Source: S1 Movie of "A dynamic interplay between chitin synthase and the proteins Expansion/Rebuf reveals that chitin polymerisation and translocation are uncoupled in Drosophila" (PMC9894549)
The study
Chitin is made by the membrane enzyme Kkv (a chitin synthase), and its deposition outside cells also needs the proteins Exp or Reb. The authors express normal and shortened versions of these proteins in Drosophila embryos and follow the enzyme and chitin in the trachea and salivary glands. Salivary glands normally express kkv but not exp or reb, and make no chitin deposits.

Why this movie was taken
It is part of the live imaging of Kkv and chitin inside cells. It shows a salivary gland of a stage 15 embryo, in lateral view, carrying GFP-kkv (the enzyme, green), ChtVis-Tomato (a live chitin probe, red) and expΔMH2 (Exp lacking its Nα-MH2 domain). Single panel, single optical plane, 63× oil objective with 2× zoom, one image every 3 s for about 2 min; the printed clock is in min:s. No scale bar is shown.

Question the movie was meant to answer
Where are the Kkv and chitin signals relative to each other, and does that relationship change over time?

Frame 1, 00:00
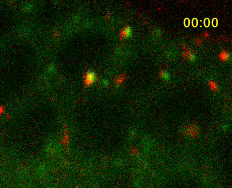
The salivary gland is a secretory epithelium whose cells make Kkv but normally lack Exp and Reb, so they deposit no chitin. Kkv is a multipass membrane enzyme: it links sugars from cytosolic UDP-GlcNAc and, at the apical surface with Exp or Reb, passes the growing chain out of the cell. In salivary glands given extra Kkv without Exp or Reb, chitin instead collects inside the cells as puncta, reported to be membrane-less (PMC12431666) and not to colocalise with Kkv vesicles (PMC4305360). Here the cells carry Exp lacking Nα-MH2, which tests what that domain contributes, and the movie asks whether enzyme and polymer stay together.

At the start, GFP-Kkv and ChtVis-Tomato concentrate in scattered puncta. The Kkv puncta are probably vesicles, over a diffuse Kkv haze that may be enzyme in the secretory pathway or out-of-focus membrane; the chitin puncta could be vesicle contents or polymer without a membrane. Several puncta carry both, with chitin and Kkv side by side and only partly overlapping; others show almost only chitin, and a few weak ones only Kkv. The offset could mean a chitin particle stuck to an enzyme-bearing vesicle, or polymer held in one part of it, but Kkv lies on the same side in most pairs, so a small channel misalignment may contribute. No continuous chitin-filled lumen appears in this plane, only a faint chitin streak beside hazy Kkv. The probe marks chitin by binding, so some puncta could be probe in transit.

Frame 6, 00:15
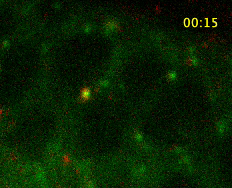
The Kkv-bearing vesicles are mobile, and in the clearest one enzyme and chitin move together over these 15 s. The brightest punctum, between dark areas that are probably nuclei, drifts toward the hazier, Kkv-rich part of the gland until 00:12 and has turned back by 00:15, without losing either signal. Its chitin is therefore probably inside the Kkv compartment or tethered to it. Their arrangement changes, though: chitin lies to one side, on the leading edge and with a faint tail until about 00:06, then draws in until it largely overlaps and fringes Kkv. The pair may have turned or become more compact. A fixed channel misalignment cannot explain this change, although other pairs keep the same-sided offset, so some may remain.

A second double-positive punctum stays paired as it moves, then blurs from 00:09, probably leaving focus. Chitin-rich puncta near the gland edge disappear, while small, mostly Kkv puncta come and go within seconds, which in one plane fits vesicles crossing the focus. Neither secretion nor chitin breakdown can be inferred. The diffuse probe signal also falls steeply while the diffuse Kkv signal hardly changes, so bleaching of the probe probably accounts for part of the chitin loss.

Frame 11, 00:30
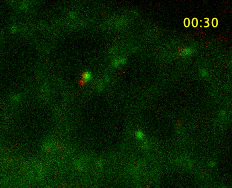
The association between Kkv and chitin loosens and then partly re-forms in the vesicle followed since the start. From 00:15 to 00:21 the Kkv punctum moves quickly between the dark, probably nuclear, areas, whose outlines shift far less, while most of its chitin lags behind. By 00:21 the main chitin spot is separated from Kkv by a small gap, their centres nearly two punctum widths apart, and only a faint chitin rim stays on the Kkv. Kkv then nearly halts and drifts slightly back. The chitin, drawn out toward it at 00:24, closes up and partly overlaps it again by 00:30.

Taking the two channels in sequence could exaggerate the lag during movement, but it should put chitin on the same side of the motion each time, and chitin was ahead of Kkv in the earlier drift. Nor can it explain the offset that persists once Kkv slows. Enzyme and polymer therefore probably occupy distinct bodies joined by a flexible link, such as a chitin particle tethered to a Kkv vesicle, or distinct parts of one deformable compartment; separate bodies meeting by chance is also possible.

Near the gland edge, a mixed punctum has chitin beside Kkv too. The lower, mostly Kkv punctum moves, vanishes at 00:24 and a similar one appears by 00:27, possibly the same vesicle crossing the focal plane. No lumenal chitin deposit appears here.

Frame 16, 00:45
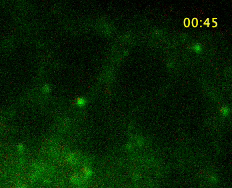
Kkv and its chitin separate again, and this time only a faint chitin fringe is left. What is probably the same Kkv punctum jumps back toward the hazy, Kkv-rich part of the gland between 00:30 and 00:33, leaving a diffuse chitin patch on its trailing side. The chitin has also moved in that direction, but less far, so it may still be tethered. By 00:36 Kkv has slowed and the patch is gone; the punctum then barely moves, keeping a weak fringe. At 00:33 chitin trails from a different side than at 00:30, which again argues against fixed misalignment alone, although sequential imaging could widen the gap during the jump. The later fringe lies on the side shared by many pairs and is too small to exclude misalignment.

The chitin around the vesicle drops to about a sixth between 00:30 and 00:39 while its Kkv falls only slightly. This could be the link between enzyme and polymer giving way, but the haze brightens, several Kkv puncta appear together and the dark, probably nuclear, outlines rearrange at 00:36, so the plane probably shifted and the patch may simply have left it. Near the gland edge, a mixed punctum becomes mostly Kkv by 00:42, while another further along keeps weak chitin beside Kkv. Bleaching probably adds to the weakening chitin signal. No lumenal deposit appears.

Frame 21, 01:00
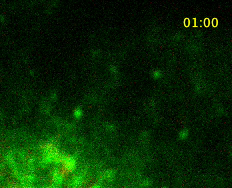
The vesicle followed since the start keeps its Kkv while its chitin fades. It creeps toward the Kkv-rich part of the gland over 15 s, but the chitin fringe beside Kkv at 00:48 weakens, and by 00:57 the punctum is almost Kkv-only. Enzyme and polymer could be parting, but the chitin may equally have tilted out of the plane, or bleached.

In the Kkv-rich part of the gland, a larger, round Kkv body that had been dim in the same place brightens abruptly at 00:54 and shows a faint chitin edge at 00:57. At 01:00 it gives way to a broad, patchy zone where Kkv and chitin overlap. Three seconds is too fast for new synthesis on this scale, and the dark, probably nuclear, outlines change too, so the plane probably reached a crowded membrane region. It lies away from the gland's outer edge, where the apical side would be expected, and in ectodermal tissues Kkv is apical (PMC12431666). Chitin reappearing there means bleaching has not erased the probe.

Near the gland edge, a Kkv punctum appears at 00:54 with chitin faintly to one side at 00:57; its identity at 01:00 is uncertain. The zone's patchiness does not establish a lumenal deposit.

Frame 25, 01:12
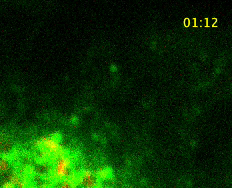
The gland's Kkv-rich region now resolves into a mesh of enzyme with chitin concentrated in some of its gaps. Both signals change little until 01:03. From 01:06 the Kkv patches brighten and merge, chitin strengthens between them, and by 01:12 several chitin-rich spots sit beside or within rims of Kkv, overlapping where the two meet. This could be convoluted apical membrane, crowded vesicles, or larger compartments holding polymer inside enzyme-bearing membrane; one plane cannot separate trapped chitin from chitin in pockets of the lumen. Both signals rise together within seconds without the mesh shifting sideways, while outlying puncta fade, so the plane is probably moving deeper into this region, although vesicle delivery could add some.

The Kkv punctum nearest the zone is probably the vesicle followed since the start, because it arrives there in small steps. It stretches at 01:06, rounds up at 01:09 and dims by 01:12, drifting only slightly and with no clear chitin left. Two puncta farther out move a short way and disappear, while another between them and the zone persists. Nothing shows them fusing with the zone. The strong chitin in the zone shows that the probe still reports, but smaller amounts on single vesicles could have bleached below detection.

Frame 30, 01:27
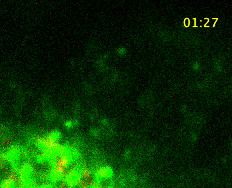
The Kkv-rich region keeps its layout while the amount of chitin seen in it changes. Chitin overlapping Kkv in the uppermost lobe peaks at 01:15 to 01:18 and is weak by 01:27. The elongated chitin spot deeper in the region follows the same course without leaving its place beside Kkv. A stable arrangement that brightens and dims within seconds fits the plane passing through a three-dimensional structure better than synthesis or release of polymer. Bleaching probably adds to the fall, because where Kkv is as bright at 01:27 as at 01:12, chitin is about a fifth weaker. Kkv stays bright and forms more distinct rounded patches around chitin-containing gaps, which fits large compartments or folded apical membrane. A lumenal deposit is still not established.

Outside it, Kkv puncta remain mobile and show no clear chitin. The nearest, probably the vesicle followed since the start, comes close to the upper lobe by 01:15, moves away by 01:21 and has a faint Kkv neighbour at 01:27, so this approach did not end in visible fusion. Another, if the same one, drifts toward the region until 01:18 and then away. Both lie closest when the region is brightest, so a shared tissue movement through the plane could produce part of this back-and-forth; vesicle transport is possible but not shown.

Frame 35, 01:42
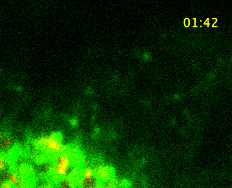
The Kkv-rich region regains chitin in the places where it had faded, which supports a persistent structure holding polymer against enzyme-bearing membrane. Between 01:30 and 01:33 chitin brightens in the upper lobe, in the elongated spot and on the rim of the gap nearest the outer lobe. It then stays strong to 01:42, overlapping Kkv at those edges, while some gap interiors keep chitin with little Kkv. Such a quick, shared return in old positions, with Kkv patches filling in too, fits refocusing better than new synthesis. Kkv returns to its brightness of 01:18 but chitin only to roughly 70% of it, so focus explains the dip and recovery, and bleaching probably the shortfall. Folded apical membrane and large compartments both remain possible.

Outside, the nearest Kkv punctum, probably still the vesicle followed since the start, comes right beside the upper lobe at 01:33, stays there through 01:36 and is away again by 01:39, with no clear chitin. It may have tethered briefly, but no fusion is visible, and its approach coincides with the region's brightening, so tissue movement could have brought the two together. The farther puncta also stay mostly Kkv-only, so in this plane mobile enzyme and clear chitin are now largely separate.

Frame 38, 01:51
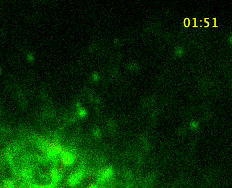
The plane probably slips partly off the Kkv-rich region, because enzyme and chitin fade from it together. From 01:45 the chitin in the upper lobe weakens, and the elongated spot keeps its place beside Kkv until 01:48, then is nearly gone at 01:51. Kkv dims too, the tip of the upper lobe disappears, and the broad mass breaks into separate patches and a rim around a gap with little chitin. A change of focus explains this better than chitin release or breakdown, with bleaching a probable addition. The rim could be the edge of a large compartment or a cut through folded apical membrane.

The Kkv puncta outside, probably vesicles, keep moving. The nearest, probably the one followed from the start, moves slowly away from the region and has a small Kkv extension or neighbour at 01:51. Another, if the same one, approaches until 01:45 and then retreats faster. A third barely moves and the region itself does not shift sideways, so uniform drift cannot explain the motion. However, the two retreat together as the region dims, so deformation of the gland or a change in depth may contribute alongside vesicle transport. More puncta appear farther out, again without clear chitin.

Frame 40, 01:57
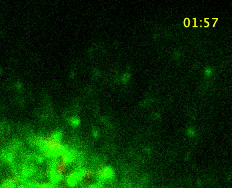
The Kkv-rich region regains much of its enzyme but only part of its chitin. By 01:54 Kkv fills the upper lobe and its tip again, and the elongated chitin spot returns faintly to its old place beside Kkv. Both persist at 01:57, as does weak chitin in the gap beside the outer lobe, but chitin stays well below its level at 01:42. The shared return in old positions fits refocusing on a persistent structure better than a burst of synthesis. The incomplete return of chitin could reflect a slightly different depth and bleaching, and does not show that polymer was lost. Chitin overlaps Kkv in the upper lobe but dominates the gaps, so polymer probably lies against enzyme-bearing membrane, in compartments or in lumenal pockets.

The nearest Kkv punctum, probably the vesicle followed since 00:00, loses its extension or neighbour as it moves toward the upper lobe by 01:54, then stays nearly still, separated from it. Two outer puncta, if the same ones, also move toward the region, while one near it hardly moves, which argues against uniform tissue drift. The approach again accompanies the region's brightening, so a depth change may contribute. None shows clear chitin or visible fusion.

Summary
Kkv makes chitin at a membrane and, with Exp or Reb, passes it out of the cell at the apical surface. In salivary glands with extra Kkv but no Exp or Reb, chitin stays inside as puncta, reported to be membrane-less (PMC12431666) and not to colocalise with Kkv vesicles (PMC4305360). Here the gland expresses Kkv with Exp lacking Nα-MH2, and chitin probe appears in puncta. At 00:00 some pair chitin with Kkv, while others carry mostly one. The clearest pair moves together until 00:15, separates by 00:21 and partly rejoins by 00:30. It separates again at 00:33, keeps a faint fringe, and is almost Kkv-only by 00:57. Probably the same vesicle then stays near the Kkv-rich region to the end, without clear chitin.

From about 01:00 the plane takes in that dense region, perhaps folded apical membrane or large compartments. Chitin lies in its gaps and overlaps Kkv at their edges. It fades by 01:27, returns by 01:33, dips at 01:51 and partly returns by 01:54 in the same places, which fits refocusing with bleaching better than synthesis. The movie establishes neither fusion, secretion nor a lumenal deposit.

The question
The movie answers this partly. Kkv and chitin are often adjacent and partly overlapping, but not identical: several puncta show this at 00:00, and the Kkv-rich region does at 01:12 and 01:42. Many pairs share a small offset in the same direction, which may be channel misalignment, so only larger or changing offsets count. The relationship does change: one pair overlaps by 00:15, is nearly two punctum widths apart at 00:21, re-forms by 00:30 and separates again at 00:33. Chitin leads the vesicle in one movement and trails in others, so neither fixed misalignment nor sequential imaging explains it all. In the companion movie (S2) of the same genotype, a chitin particle likewise switches sides of a Kkv vesicle. Whether the final loss of chitin (00:36 to 00:57) is true dissociation is unclear, because the plane shifts at 00:36 and the probe bleaches. With no control in this movie, the effect of removing Nα-MH2 cannot be judged, although intracellular puncta without an evident lumenal deposit resemble the outcome reported without Exp or Reb.

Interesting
1. Chitin sits beside Kkv and its position changes (00:00 to 00:33). A chitin particle may be tethered to the outside of a Kkv vesicle and come loose, or polymer may occupy one part of a deformable compartment. I am fairly sure that the arrangement changes, less sure of its cause. A membrane marker, fast simultaneous two-channel volumes with bead calibration, then correlative electron microscopy, would test this.

2. The same Kkv vesicle probably moves back and forth near the Kkv-rich region, coming beside it at 01:33 to 01:36 and then leaving. It could be delivery or recycling traffic, but it lies closest when the region is brightest, so gland movement through the plane may drive some of it. The motion is fairly certain, the route is not. Volumes over time with a fixed tissue landmark, Rab5, Rab7 and Rab11 markers and blocked endocytosis could separate these.

3. Chitin repeatedly reappears in the same gaps of the Kkv mesh (01:12, 01:42, more weakly at 01:57). Polymer may be trapped under the apical membrane, in compartments or in apical pockets. I am fairly sure the structure persists, unsure what it is. An apical membrane marker, a lumenal tracer and z-stacks would tell, with catalytically dead Kkv as a control for probe accumulation.

